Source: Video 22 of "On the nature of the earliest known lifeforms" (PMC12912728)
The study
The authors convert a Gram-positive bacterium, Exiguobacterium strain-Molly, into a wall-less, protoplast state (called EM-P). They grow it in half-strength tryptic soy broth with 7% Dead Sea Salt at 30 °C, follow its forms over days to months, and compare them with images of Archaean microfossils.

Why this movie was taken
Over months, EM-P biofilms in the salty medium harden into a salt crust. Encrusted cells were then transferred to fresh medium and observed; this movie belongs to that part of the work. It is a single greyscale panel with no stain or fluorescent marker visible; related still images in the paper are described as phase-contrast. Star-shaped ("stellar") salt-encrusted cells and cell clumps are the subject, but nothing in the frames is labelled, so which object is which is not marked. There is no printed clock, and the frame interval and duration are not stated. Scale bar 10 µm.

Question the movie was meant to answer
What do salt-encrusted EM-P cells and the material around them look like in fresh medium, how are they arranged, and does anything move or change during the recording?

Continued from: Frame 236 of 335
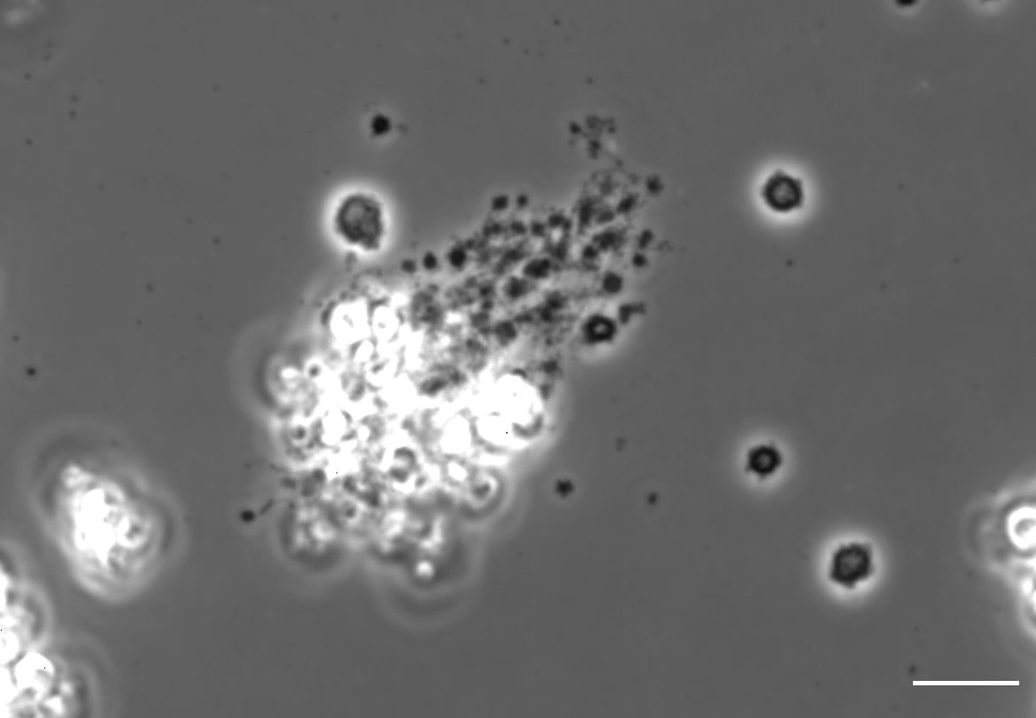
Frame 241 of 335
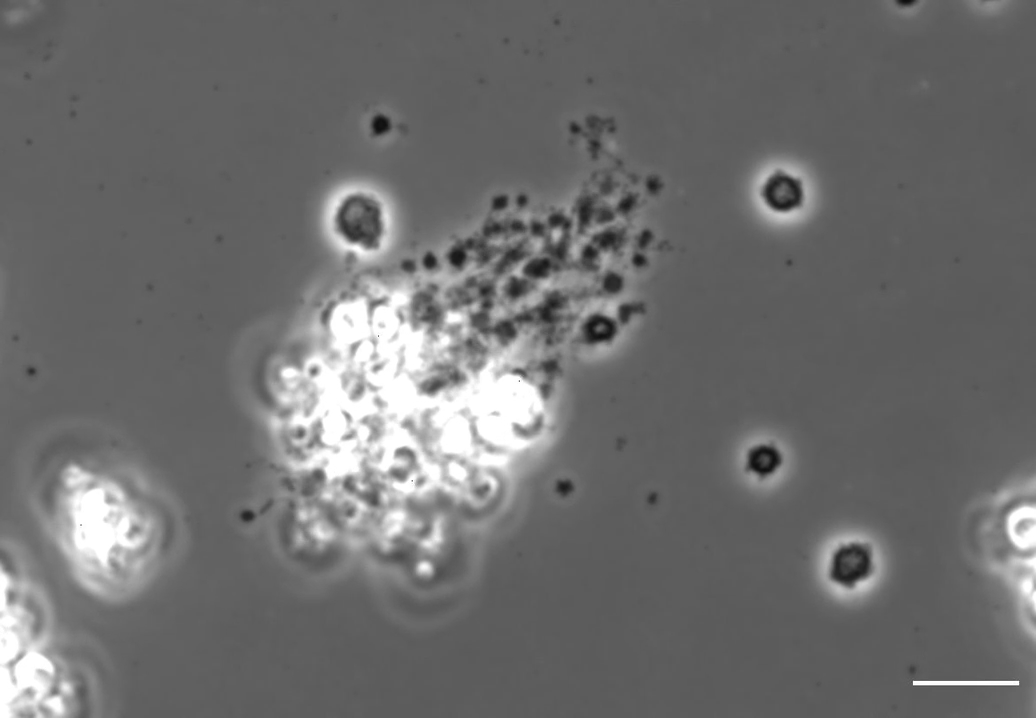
The apron body near the edge pair swings back toward the medium by about 0.15 µm, reversing its last movement, so it is fluctuating rather than travelling. The solitary EM-P cells do not change: none swims, swells, lyses, divides or sheds its coat. The large knobbly cell keeps its gap from the clump, and the faint small body lying between them neither drifts away nor joins either one. This body could be a shed fragment, a small vesicle or a bit of matrix, but the frames show no connection that would make it a bud or a daughter cell.

The faint granule beyond the large knobbly cell jumps by nearly 0.4 µm within these five frames, as far as it moved over much longer intervals. A tethered particle reaches its limit quickly and then gains nothing with time, so this supports a tether in fluid. The small star-pointed body keeps its points, and the apron's average arrangement is unchanged, so the matrix flexes without visibly dispersing.

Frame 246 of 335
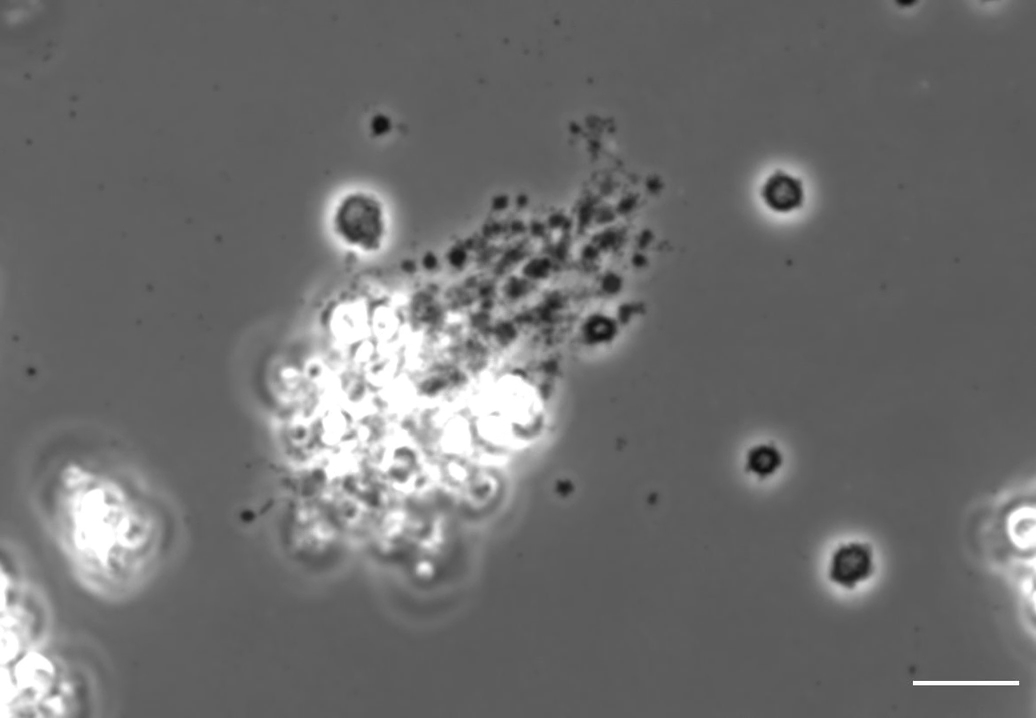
The encrusted EM-P cells do not visibly change over these five frames: none swims, swells, lyses, divides or sheds its coat. The small star-pointed body keeps its place and its short points, with only flicker-sized differences along its edge, so nothing suggests that the points are dissolving or that a crenated membrane is rounding up. The apron keeps flexing locally: the solid dark body next to the ring-like cell shifts by about 0.1 µm while the ring-like cell does not move.

The faint small body between the large knobbly cell and the clump also stays put, and the cell's ragged edge facing it keeps its outline. A fragment being actively shed would probably separate further, but one shed earlier and now stuck to the glass would look just like this. The pinpoint specks that vanish from the refractile mass are image noise, not granules released or dissolved. The interval adds no new evidence on viability or on slow loss of the crust.

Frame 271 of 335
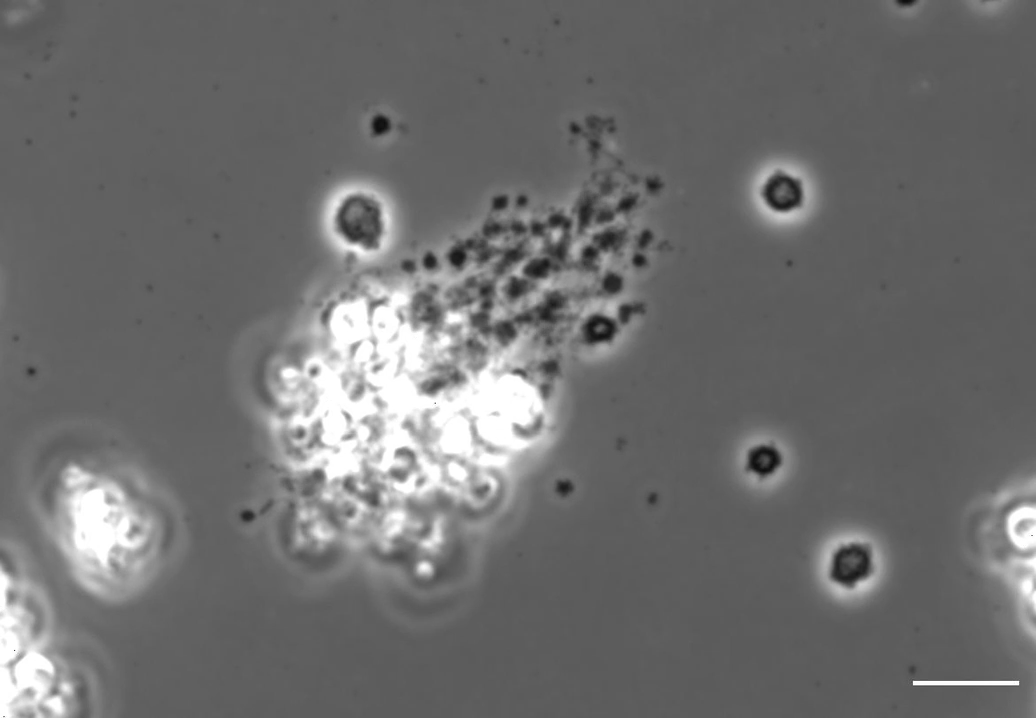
The displaced apron body returns toward the clump, shifting by about 0.2 µm and blurring again, back near its original place. Its outward move was thus reversible, as elastic matrix or a shallow pocket would allow, and it released nothing. No EM-P cell swims, swells, lyses, divides or sheds its coat over this longer interval. The small star-pointed body keeps its points and orientation, and the ring-like cell stays docked on the apron. About a fifth of the apron's bodies shift by more than 0.05 µm without changing the overall arrangement, so fresh medium has not visibly dispersed the matrix or crust.

The faint granule beyond the large knobbly cell ends about 0.3 µm from its earlier position, while a similar granule nearby and the cell itself stay put. Its recurrent offsets, without net travel, fit a loosely tethered particle in restricted Brownian motion. Thermal jitter of one granule implies fluid around it, not a living, motile cell. Most still neighbours are probably adhered to the glass. Viability and slow crust dissolution remain unresolved.

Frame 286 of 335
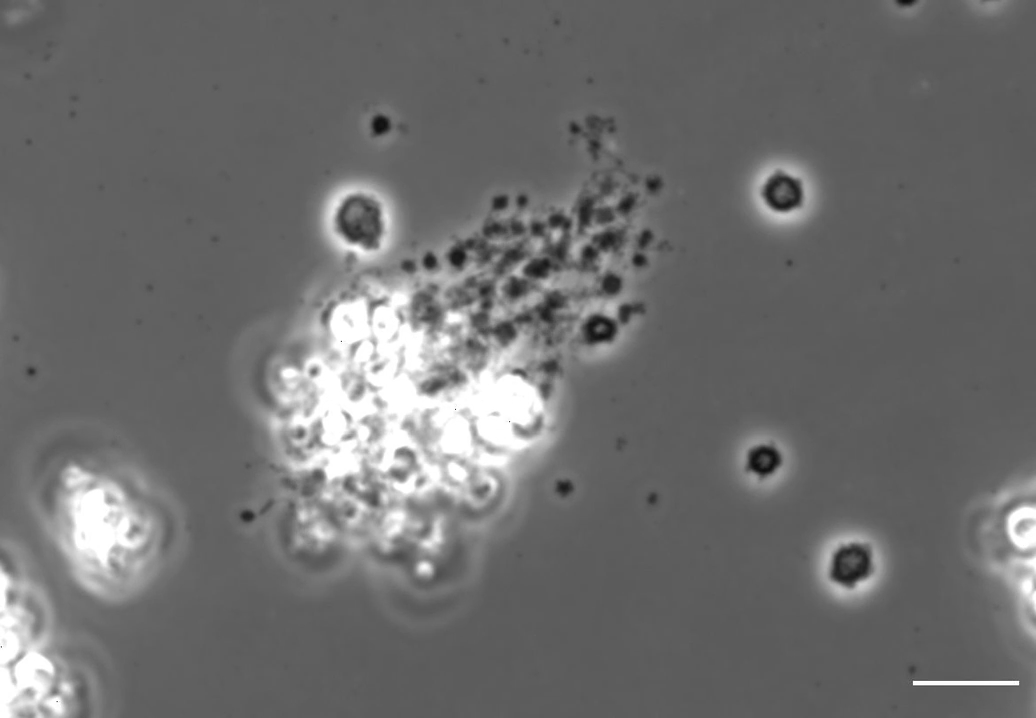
The encrusted EM-P cells do not visibly change over this interval: none swims, swells, lyses, divides or sheds its coat. The small star-pointed body keeps its points and the ring-like cell stays docked on the apron. The faint granule beyond the large knobbly cell ends about 0.3 µm away from its last position, still inside the small region it has occupied throughout, and several apron bodies shift by about 0.1 µm around unchanged average places.

One limit applies to the thick mass. Its most refractile bodies saturate the image, so only their outlines can be followed; their borders and contacts hold, but changes in their contents could go unseen. The thinner apron and the solitary cells are not saturated, and the constant density of the solitary cells remains the better evidence against lysis or rapid coat loss. Neither observation separates dormant cells from dead, mineral-coated remains.

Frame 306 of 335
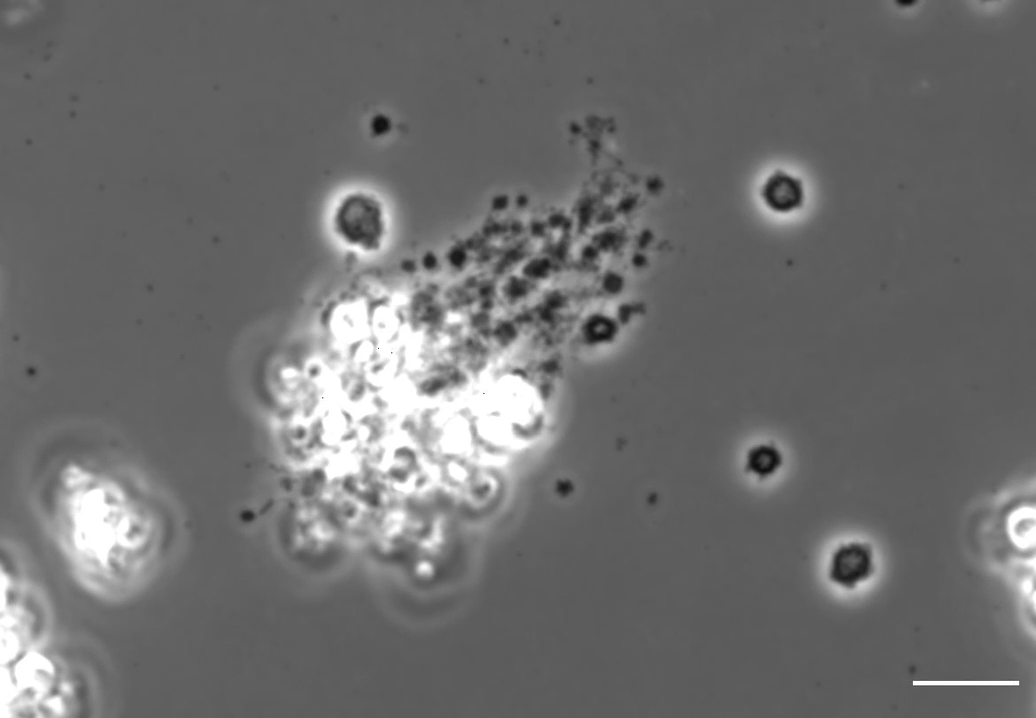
The encrusted EM-P cells hold still over these twenty frames while the clump's softer parts keep moving: none swims, swells, lyses, divides or sheds its coat. The ring-like cell stays docked on the apron, and the solitary knobbly cells keep their outlines and density. The solid dark body beside the ring-like cell shifts by about 0.15 µm, far more than the fixed cells do, so this body is held compliantly. At the margin of the refractile mass opposite the apron, a dark, elongated body shifts or changes its tilt by about 0.25 µm; the thick mass therefore also has some mobile parts at its edge.

The small star-pointed body again keeps its blunt points. At just under 2 µm across, it matches the apron's dark bodies better than the 3–5 µm knobbly cells, so it may be the same kind of object lying free of the matrix, although no detachment is seen. If so, stellar outlines could be hidden by crowding within the apron. The shape alone still cannot separate a salt crust from a crenated membrane, or a dormant cell from a dead one.

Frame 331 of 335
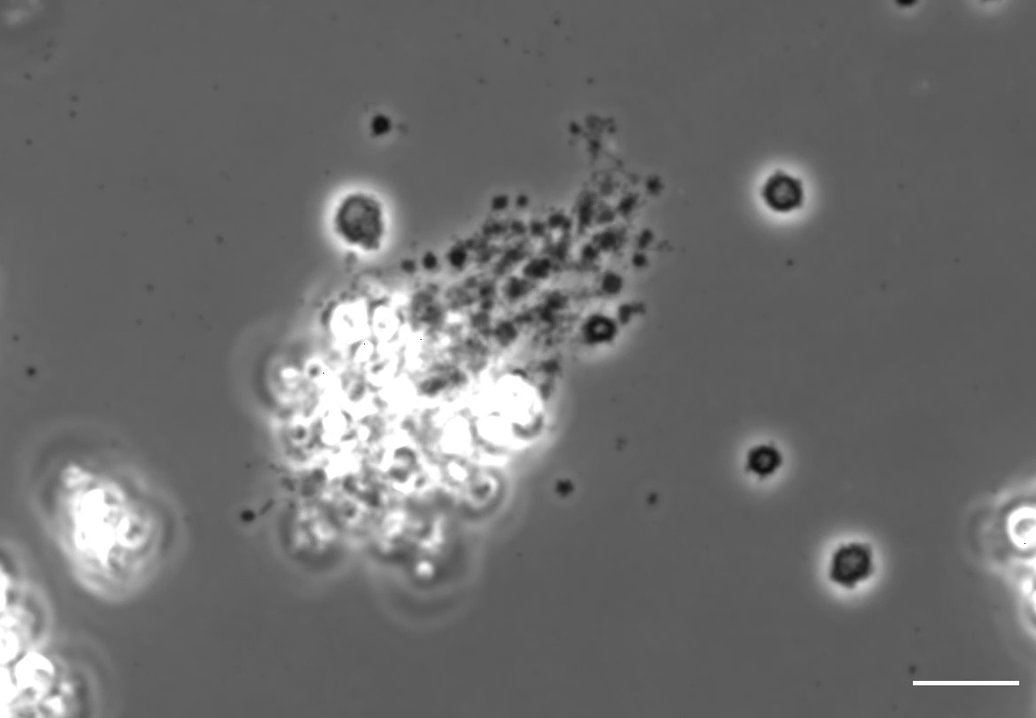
The encrusted EM-P cells reach almost the end of the recording without visible change: none swims, swells, lyses, divides or sheds its coat. The small star-pointed body keeps its blunt points and the ring-like cell stays docked on the apron. The apron's bodies still jitter by up to about 0.15 µm, but they end close to where they began the recording, so the matrix is flexible yet intact: fresh medium has not visibly dispersed it or dissolved the crust.

The faint granule beyond the large knobbly cell ends about 0.35 µm from its earlier position, and the one beside the smaller refractile clump has moved by about 0.7 µm, while a darker granule nearby and the cells stay put. Restricted Brownian motion of a few loosely held particles in fluid explains this, with most loose granules adhered and most cells bound. It is not evidence of swimming. Whether the cells are dormant or dead, and whether their outlines reflect salt or crenated membrane, remains open.

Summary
EM-P cells lack a wall, so their shape depends on membrane area, internal volume and osmolarity, plus any mineral coat acquired in the salty biofilm. At frame 1 they lie as solitary cells and in clumps. The central clump, about 50 µm long, joins a thick refractile mass of round profiles to a thin apron of dark bodies in granular material. Solitary bodies about 3–5 µm across have knobbly rims and paler centres, and a smaller one has blunt points. Through frames 101, 221, 246 and 331, none visibly swims, swells, lyses, divides or loses its coat, and the solitary cells stay within about 0.01 µm. The apron is softer: about half its bodies jitter by 0.02–0.07 µm (root mean square) around fixed places, and one at its edge moves about 0.35 µm toward the medium near frames 136–161, then returns by about frame 261. One free granule wanders within about 0.3 µm of its mean position, and another over about 1 µm. This fits thermal motion in fluid and elastic matrix. Stable outlines fit osmotic balance, adhesion or a stiff coat. They do not reveal viability, and elapsed time is unknown.

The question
The movie answers this partly. Frame 1 shows the forms and arrangement clearly: isolated knobbly or short-pointed bodies, dense refractile clumps, and an apron of closely spaced dark bodies with one ring-like cell at its edge. Something does move: apron bodies, a spur at the apron's tip, small dark bodies at the margin of the refractile mass, and a few free granules (compare frames 1, 131, 186 and 271). The solitary cells and the overall clump do not. No motion is directed, and nothing is released. Saturation could hide changes inside the refractile mass. The movie cannot show that the coats are salt, which bodies are truly stellar encrusted cells, whether they live, or whether crust dissolves over longer times.

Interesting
1. The clump divides sharply into a refractile mass and a thin apron, and the apron's middle jitters more than the part next to the mass. The mass may be more mineralised or only more tightly packed. The contrast is certain, its cause is not. Z-stacks with membrane, DNA and matrix stains, plus elemental mapping, could separate these.

2. Pale-centred bodies about 3–5 µm across coexist with solid-looking dark ones of 1–2 µm. The small ones could be daughters, shrunken cells or mineral-filled remnants, and the pale centres could be vacuoles or phase optics. I am fairly sure of the size difference, unsure of any lineage. Membrane and DNA staining with long time-lapse would test this, and dilution or regrowth assays would test osmotic response and viability.

3. The solitary cells' rims do not fluctuate visibly. Log-phase EM-P membranes undulate continuously, even after aldehyde killing, but stop after detergent or in isotonic, carbon-rich medium without salt (PMC10963365). So still rims may report a crust, permeabilised membranes or balanced osmolarity, but not death as such. Confidence in the stillness is high, in its cause low. Timed recording of fresh, encrusted and detergent-treated cells side by side would distinguish these.

